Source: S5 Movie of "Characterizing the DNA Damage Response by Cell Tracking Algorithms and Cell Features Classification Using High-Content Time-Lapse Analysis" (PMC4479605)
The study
The authors film living MCF10A cells (non-malignant human mammary epithelial line) expressing histone H2B-GFP and the DNA repair protein 53BP1-mCherry, before and after X-rays, and use automated image analysis to follow the DNA damage response in single cells.

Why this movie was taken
It follows one nucleus given 200 cGy (2 Gy), one of several example cells at a low and a high dose. The single greyscale panel is presumably the 53BP1-mCherry channel (not stated in the caption); 53BP1 can gather into bright spots (foci) at DNA breaks. Frames are projections of z-stacks (20X objective), cropped around the tracked nucleus and registered to reduce its shifts and rotation. Frames 1-4 are before irradiation, 15 min apart; frames 5-13 are after it, 5 min apart (frame 13 is 45 min after); frames 14-46 are 15 min apart, ending 9 h after. There is no printed clock or scale bar; elsewhere the paper gives 1 pixel = 0.1 square µm, which may apply here.

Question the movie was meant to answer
How are 53BP1 foci distributed in the nucleus before and after this dose, and how do their number, brightness and position behave over time?

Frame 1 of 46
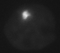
This single mammary epithelial nucleus starts with most of its 53BP1 in a diffuse pool and one large, pre-existing accumulation, before any X-rays. 53BP1 normally moves through the nucleoplasm. When a double-strand break forms, ATM phosphorylates H2AX in the flanking chromatin, and MDC1 then recruits the ubiquitin ligases RNF8 and RNF168. 53BP1 binds the resulting ubiquitin mark together with methylated histone H4, building a focus that protects the ends from resection and favours end joining. A dose of 2 Gy typically makes tens of breaks per nucleus, so the experiment will test how this pool redistributes, and how foci later resolve.

Assuming this is the 53BP1-mCherry channel, the faint, nearly even signal outlines a rounded interphase nucleus, and its dimmer patches are probably nucleoli. The one compartment, toward the nuclear edge, spans about a sixth of the nuclear width and is lobed, so it could be several merged or overlapping domains; the z-projection cannot separate them. Its size and solitude resemble the 53BP1 nuclear bodies that, in other cells, shelter under-replicated DNA inherited through mitosis into G1. A persistent spontaneous break or an aggregate of the fusion protein remains possible, since no cell-cycle or damage marker is shown.

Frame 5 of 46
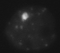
Within about five minutes of 2 Gy, 53BP1 is already gathering at many new sites, so the H2AX–MDC1–RNF8/RNF168 relay has probably marked broken chromatin fast enough to recruit it. Some 15 to 20 small, dim foci now dot the nucleus from centre to rim, with few in the dim patches that are probably nucleoli. This scatter fits X-rays breaking DNA throughout the nucleus. The foci's faintness suggests early loading, and breaks whose foci have not yet formed would be missed.

Not every focus is radiation-induced. Before the dose, a second focus appeared below the large body and persisted, and it is probably one of the close pair now seen there. It could mark a spontaneous break or a domain that moved out from behind or split off the large body; a few barely detectable specks also preceded the dose. The large body persists, but its integrated signal is more than a quarter below its last value before the dose and outside its earlier range, while the total nuclear signal is unchanged. It may be losing 53BP1 to the nucleoplasm and so indirectly to the new sites, although a changed position or depth after irradiation could contribute.

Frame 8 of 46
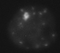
By 20 minutes after the dose, the nucleus is loading more 53BP1 onto many damage sites rather than clearly adding new ones. About 15 foci are visible, a count similar to that at five minutes, but several are brighter, notably beside the large body and along the nuclear rim. This fits foci maturing as H2AX phosphorylation spreads and RNF168 amplifies the ubiquitin mark, giving each break more binding sites. The near-disappearance of most foci at 15 minutes was almost certainly defocus, not 53BP1 release, since they are back five minutes later.

Individual sites diverge: the close pair below the large body has faded and shifted, and two neighbouring foci at the rim now look like one main focus. Repair or clustering could explain these changes, but so could movement in depth or altered focus. The large body is now more compact and irregular, and its integrated signal is some 40 to 45% below its last level before the dose as the new foci brighten. The defocus at 15 minutes had barely changed that signal, so focus alone is a poor explanation, and the body is probably giving up 53BP1.

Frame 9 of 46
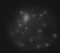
At 25 minutes, 53BP1 occupies more damage sites than the previous view revealed: about 18 to 20 foci, including several distinct ones in the nuclear interior where little was visible five minutes earlier. Some may be late-forming foci at breaks where RNF168-dependent ubiquitination has only now built enough binding sites. However, the large body blurred and dimmed in the same interval, so much of the gain probably comes from a different depth of the nucleus being in focus. The 20-minute count of about 15 was therefore probably too low.

The foci along the rim and near the large body mostly persist, with several as bright or brighter, which argues that these breaks still hold 53BP1 and are not yet resolved. One faint focus above the large body is lost, but a change in depth could hide it as easily as repair. The large body's integrated signal drops again, to roughly 40% of its level before the dose. Blur accounts for some of this step, but the drop continues the earlier decline, so release of 53BP1 into the shared pool remains likely; whether the same molecules reach the new foci cannot be seen.

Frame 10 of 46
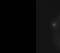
The damage response cannot be followed at 30 minutes, because the crop has jumped almost entirely off the tracked nucleus, probably through a registration error. The empty area lies outside the recorded image, so the missing foci and large body do not show 53BP1 release, repair or cell loss. Nothing physiological would clear some 18 to 20 foci along with the diffuse nuclear pool in five minutes and leave a straight-edged blank.

What remains is the faint margin of a nucleus carrying one compact focus, about as bright as the stronger foci five minutes earlier. If this is the same nucleus, at least one site near its rim still holds 53BP1, as expected while breaks remain under repair. However, the focus cannot be matched to an earlier one, and the margin could belong to a neighbouring cell. This time point should be left out of any focus count or measure of movement.

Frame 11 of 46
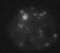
At 35 minutes after 2 Gy, the nucleus is still holding 53BP1 at many damage sites, with no sign yet that repair is clearing them overall. About 18 to 20 foci accompany the large body, much as at 25 minutes, which confirms that the blank in between was a tracking failure. Roughly half are now compact and distinct, mostly near the rim; the others remain faint. Breaks in different chromatin may be accumulating 53BP1 at different rates, although depth also affects brightness. In many cell types, focus numbers peak at around this time, when new recruitment roughly balances early repair.

A close pair again lies below the large body. If it is the earlier pair, its fading at 20 minutes was more likely a change in depth or focus than repair. The large body has refocused into a brighter and a dimmer lobe, supporting overlapping or merged domains. It is still the brightest structure, but even in this sharp view it holds only about half its signal from before the dose, so its loss of 53BP1 is not just blur.

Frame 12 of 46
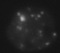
At 40 minutes, the nucleus keeps 53BP1 at essentially the same damage sites, with no clear wave of recruitment or clearance over these five minutes. Nearly all the foci seen at 35 minutes can be matched one to one, and the brighter ones remain the brighter ones. In other cells, 53BP1 molecules exchange at foci within seconds to minutes, so this stability probably reflects lasting histone marks around breaks still under repair, rather than fixed protein.

The foci shift together, turning slightly as a set while keeping their spacing. This is rotation of the whole nucleus left after registration, and it gives no evidence that individual breaks are migrating or clustering. The close pair below the large body keeps its spacing, strengthening the view that its earlier fading was not repair. The large body's dimmer lobe is less distinct and one speck beside a focus has almost vanished, but both changes are within the flicker seen before.

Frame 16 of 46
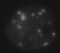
Between 40 and 90 minutes after 2 Gy, the nucleus sorts its 53BP1 sites: some keep loading while weaker ones fade, so the total stays roughly level. Two sites near opposite edges of the nucleus grow stepwise from barely detectable to distinct foci, and an interior focus also brightens. Their gradual rise suggests slow build-up of ubiquitinated chromatin at persistent or late-processed breaks, although movement in depth could contribute. Meanwhile, a faint focus near the rim above the large body and another among the brighter foci across from it dwindle over several frames, as expected if simpler breaks are being rejoined. Most bright foci persist, so repair there is probably incomplete.

The large body loses about another quarter of its signal and loosens while neighbouring foci hold or brighten and the diffuse pool stays level, which argues against general bleaching or defocus. It now holds 30 to 40% of its level before the dose. Continued release of 53BP1 is the simplest reading, perhaps through competition from the new sites; spreading or tilting of its subdomains would add to the dimming.

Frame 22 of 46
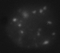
Between 90 minutes and 3 hours after 2 Gy, the nucleus seems to be entering net repair while holding 53BP1 at its more persistent breaks. Distinct foci fall modestly, from about 13 to 11, and several faint specks go. The focus at the rim farthest from the large body dims gradually over the last hour, as expected if 53BP1 leaves a rejoined break. Other sites still load: the rim focus below the large body strengthens to become one of the brightest, and another across the nucleus brightens and lengthens. The close pair becomes one focus, by clustering, loss of one member or overlap in projection.

The large body stays bright until 2 hours, then within 15 minutes turns broad and hazy along with its neighbour, which later almost vanishes, while an interior focus sharpens. In that same step two foci at distant parts of the rim lose a third to a half of their signal and then largely recover by 3 hours, so the nucleus shifted in depth or tilted. That step cannot be read as release, but it came after the body had already fallen to about a third of its signal before the dose, so the earlier loss stands.

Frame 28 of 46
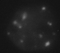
Between 3 and 4.5 hours after 2 Gy, the nucleus continues net repair, concentrating its remaining 53BP1 at fewer, persistent sites. Distinct foci fall from about 11 to 9. The clearest losses are two neighbours along the rim beyond the large body: the nearer fades within about 45 minutes, the next by about 4 hours. The adjacent outermost focus meanwhile becomes brighter and rounder, so general defocus is unlikely; the second focus fades without drawing closer to it, so rejoining is more probable than merging.

The rim focus opposite the large body strengthens to become the brightest, passing through a two-lobed form before rounding up. It may hold clustered breaks or subdomains of one large repair compartment. Other sites mislead: the bright focus below the large body fades, then recovers, and a rim focus appearing at about 4 hours could be late or rotated into view.

The large body re-brightens, then narrows, as expected if part of its haze was a depth effect. Even at its best it regains only about a quarter of its signal from before the dose, so most of the loss was not reversed.

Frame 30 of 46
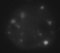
Between 4.5 and 5 hours after 2 Gy, the nucleus retains 53BP1 at essentially the same persistent sites and rearranges some of them, with no distinct focus clearly resolved. All of about nine remain, so net clearance has slowed or paused, as expected if the remaining breaks are harder to repair.

The brightest rim focus changes from elongated to compact while holding its brightness, which suggests reorganisation of the chromatin beneath more than fresh loading. Across the nucleus, a two-lobed focus becomes a V, probably because neighbouring 53BP1 domains shift or tilt relative to each other. Its lobes could be one break's subdomains or adjacent breaks.

The large body dims and turns hazy over both steps, and its inner neighbour blurs too, while the rim focus beside them broadens. A change in depth probably explains part of this, since the body has recovered partially from similar haze, but it now holds only about a sixth of its signal from before the dose and continued 53BP1 loss is equally possible. Faint interior specks flicker near detection and are not clear evidence of new breaks.

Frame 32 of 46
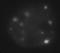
Between 5 and 5.5 hours after 2 Gy, the nucleus keeps 53BP1 at the same nine or so persistent sites, and none is clearly resolved, so net repair still looks slow. The brightest rim focus gains a little signal as it becomes a compact oval, so 53BP1 remains strongly retained there, as expected if breaks or damage-marked chromatin persist.

The V-shaped focus across the nucleus closes into one tapered spot in the first 15 minutes and stays that way. Its domains have probably drawn together or come to overlap in projection, so this is not evidence that one break was repaired. The faint interior focus nearest the lower rim dims in the first step and then holds; it could be releasing 53BP1 as its break is rejoined, but it is still visible.

The large body stays hazy, without the recovery seen before. Its spacing from neighbouring foci also changes as the nucleus turns slightly, so tilt still competes with gradual 53BP1 loss.

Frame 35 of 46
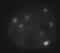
Between 5.5 and 6.25 hours after 2 Gy, the nucleus resumes slow net repair: about six of its nine or so 53BP1 sites remain distinct. The others, a faint focus at the rim below the large body and two faint interior foci between it and the lower rim, dim to near detection. Nearby foci sharpen meanwhile, so defocus alone is unlikely, and gradual 53BP1 release as breaks are rejoined is probable.

The brightest rim focus fluctuates but ends essentially unchanged, consistent with persistent damage or damage-marked chromatin. The tapered focus across the nucleus becomes elongated again, supporting the view that its earlier closing was rearrangement or overlap, not repair.

The rim focus beside the large body becomes compact and its inner neighbour recovers, yet the body stays hazy and dims slightly. This uncoupling strengthens the case for real 53BP1 loss or loosening there, although tilt could still bring its neighbours into focus without it.

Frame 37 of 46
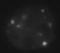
Between 6.25 and 6.75 hours after 2 Gy, the nucleus continues slow, selective clearance while most persistent sites keep their 53BP1. The faint interior focus near the lower rim is lost within the first 15 minutes and stays undetectable, completing a stepwise decline that fits release from a rejoined break. The faint rim focus below the large body stays near detection without a clear further change, so its repair is not complete.

The brightest rim focus goes from elongated to round and loses about a fifth of its signal over the two steps. Its domains have probably compacted or turned end-on, with modest 53BP1 loss possible. The hooked interior focus also blurs and dims, and the focus across the nucleus tapers again; depth could explain both.

The large body fades further into haze while the neighbouring rim focus stays compact and bright. This continued uncoupling favours gradual 53BP1 loss or loosening there, without excluding tilt. A faint spot inside the upper rim strengthens slightly, but remains too weak to call new damage.

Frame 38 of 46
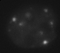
Between 6.75 and 7 hours after 2 Gy, the nucleus holds 53BP1 at all its distinct persistent sites, so no further clearance is visible. The brightest rim focus is essentially unchanged, as expected if damage or damage-marked chromatin persists there. The tapered focus across the nucleus now shows a compact head and a faint separate spot at its tail, which fits neighbouring domains shifting or coming apart in projection better than a new break. The faint spot inside the upper rim weakens again, so it was probably flicker near detection.

The foci turn together as the nucleus rotates, but the large body also moves inward relative to the compact rim focus beside it. Such uneven spacing suggests the nucleus is tilting, with these sites at different depths, or deforming slightly. The body stays hazy at about a tenth of its signal from before the dose, but barely dims further. Its 53BP1 may now be close to steady, though tilt makes that level uncertain.

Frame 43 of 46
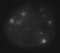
Between 7 and 8.25 hours after 2 Gy, the nucleus keeps 53BP1 at most persistent sites while some of their domains rearrange, so repair remains incomplete. The inner focus below the large body opens within 15 minutes from a compact spot into a dimmer, curved, two-lobed band and stays that way. Chromatin subdomains or adjacent damage sites probably moved apart or turned, so its lower peak brightness need not mean 53BP1 release. The brightest rim focus elongates, then becomes rounder, and loses about a quarter of its signal from 7.25 hours on; some 53BP1 is probably leaving it, although reorientation or depth may contribute.

The large body stays faint until about 7.75 hours, then becomes compact and brighter over the last 30 minutes. Tilt, depth or some renewed loading could explain this. It regains only about a sixth of its signal from before the dose, so most of its earlier loss persists. As it sharpens, the focus at the rim across from it fades abruptly within 15 minutes. That site may be releasing 53BP1 after rejoining, but the opposite changes also fit tilting, so I would not count it as repaired.

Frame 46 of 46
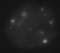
Between 8.25 and 9 hours after 2 Gy, the nucleus still holds 53BP1 at its main persistent sites, so repair remains incomplete as the recording ends. About five distinct foci remain beside the large body, plus several faint ones, against 18 to 20 foci at the early plateau. The brightest rim focus stays compact but dips within 15 minutes and recovers only in part, ending about a third below its highest signal. Some 53BP1 has therefore probably left this site, although depth adds to the fluctuation.

The curved focus below the large body loses signal within 15 minutes, becoming a faint spot with a weak strand toward the body, and stays dim. Its domains may be releasing 53BP1 as breaks are rejoined, although spreading or a depth change could look similar.

The rim focus across from the large body, which had faded abruptly, regains about two-thirds of its earlier signal by the end, so that fading was not completed repair. The body is hazier but keeps its integrated signal, at about a sixth of the level before the dose, so most of the 53BP1 it lost has not returned.

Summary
In this nucleus, presumed 53BP1 loads onto X-ray-damaged chromatin and then gradually leaves most sites. In other cells, ATM, H2AX, MDC1 and RNF8/RNF168 create the marks it binds; none was imaged here. Before 2 Gy, the nucleus held one large 53BP1 body with about a quarter of the nuclear signal, then a small second focus. Some 15 to 20 dim foci were present at 5 minutes, and 18 to 20 at 25 to 40 minutes, many of them brighter. As they brightened, the large body lost about half its signal by 35 minutes and about two-thirds by 2 hours, while total nuclear signal stayed within about 15% of its starting level and the diffuse pool did not fall. Between 40 and 90 minutes, some sites kept loading while weaker ones faded. Distinct foci then fell to about 11 by 3 hours, 9 by 4.5 hours and 6 by 6.25 hours. About five remained beside the large body at 9 hours, plus several faint ones, so clearance was incomplete. This decline fits repair of simpler breaks first, but 53BP1 loss does not prove rejoining. Depth and tilt made individual sites flicker.

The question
The movie answers partly, for one nucleus. Before irradiation (frames 1-4), 53BP1 was concentrated in one large body near the edge, with a small later focus and barely detectable specks. Afterwards, foci were scattered from centre to rim (frames 5-12), and numbers fell slowly (frames 16-46). Brightness diverged: one rim focus strengthened (frames 22-35), then lost about a third of its signal but remained brightest, while others faded. Most relative movement was whole-nucleus rotation and some tilt, with local elongation, apparent merging and opening of foci; none showed clear long-range migration. Frame 10 is a tracking failure and frame 7 is defocused. Projection, missing break markers and the single cell limit exact counts and repair rates.

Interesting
1. The large body loses signal from the first view after the dose and never regains more than about a quarter of it after 2 hours, whereas the new foci gain a similar amount in the first 90 minutes. It may release 53BP1 because new sites compete for a shared, rapidly exchanging pool (recovery takes tens of seconds in foci of other cells, PMC12461648). In another nucleus given the same dose in this study, two of three earlier accumulations also shrank as new foci formed; after 0.1 Gy, one earlier body dimmed by about a third and another held or grew for over half an hour. Moderate confidence in net loss, low in competition, because depth, tilt and normal turnover contribute. Test: three-dimensional imaging, photoactivated 53BP1 in the body, a dose series and unirradiated controls.

2. One rim focus strengthens for hours and switches between elongated, two-lobed and round forms before partly fading. It could be clustered breaks or one complex break with several chromatin subdomains. Moderate confidence in growth, low in cause. Test: super-resolution imaging with γH2AX, RIF1 and RPA.

3. Four of the five late foci lie near the rim, but several rim foci also faded and one interior focus lasted, so peripheral location did not by itself predict persistence. Slower repair in peripheral heterochromatin remains possible, but so few foci in one projected nucleus cannot show it. Test: map focus lifetimes in three dimensions against lamin and H3K9me3 in many nuclei, with and without ATM inhibition.

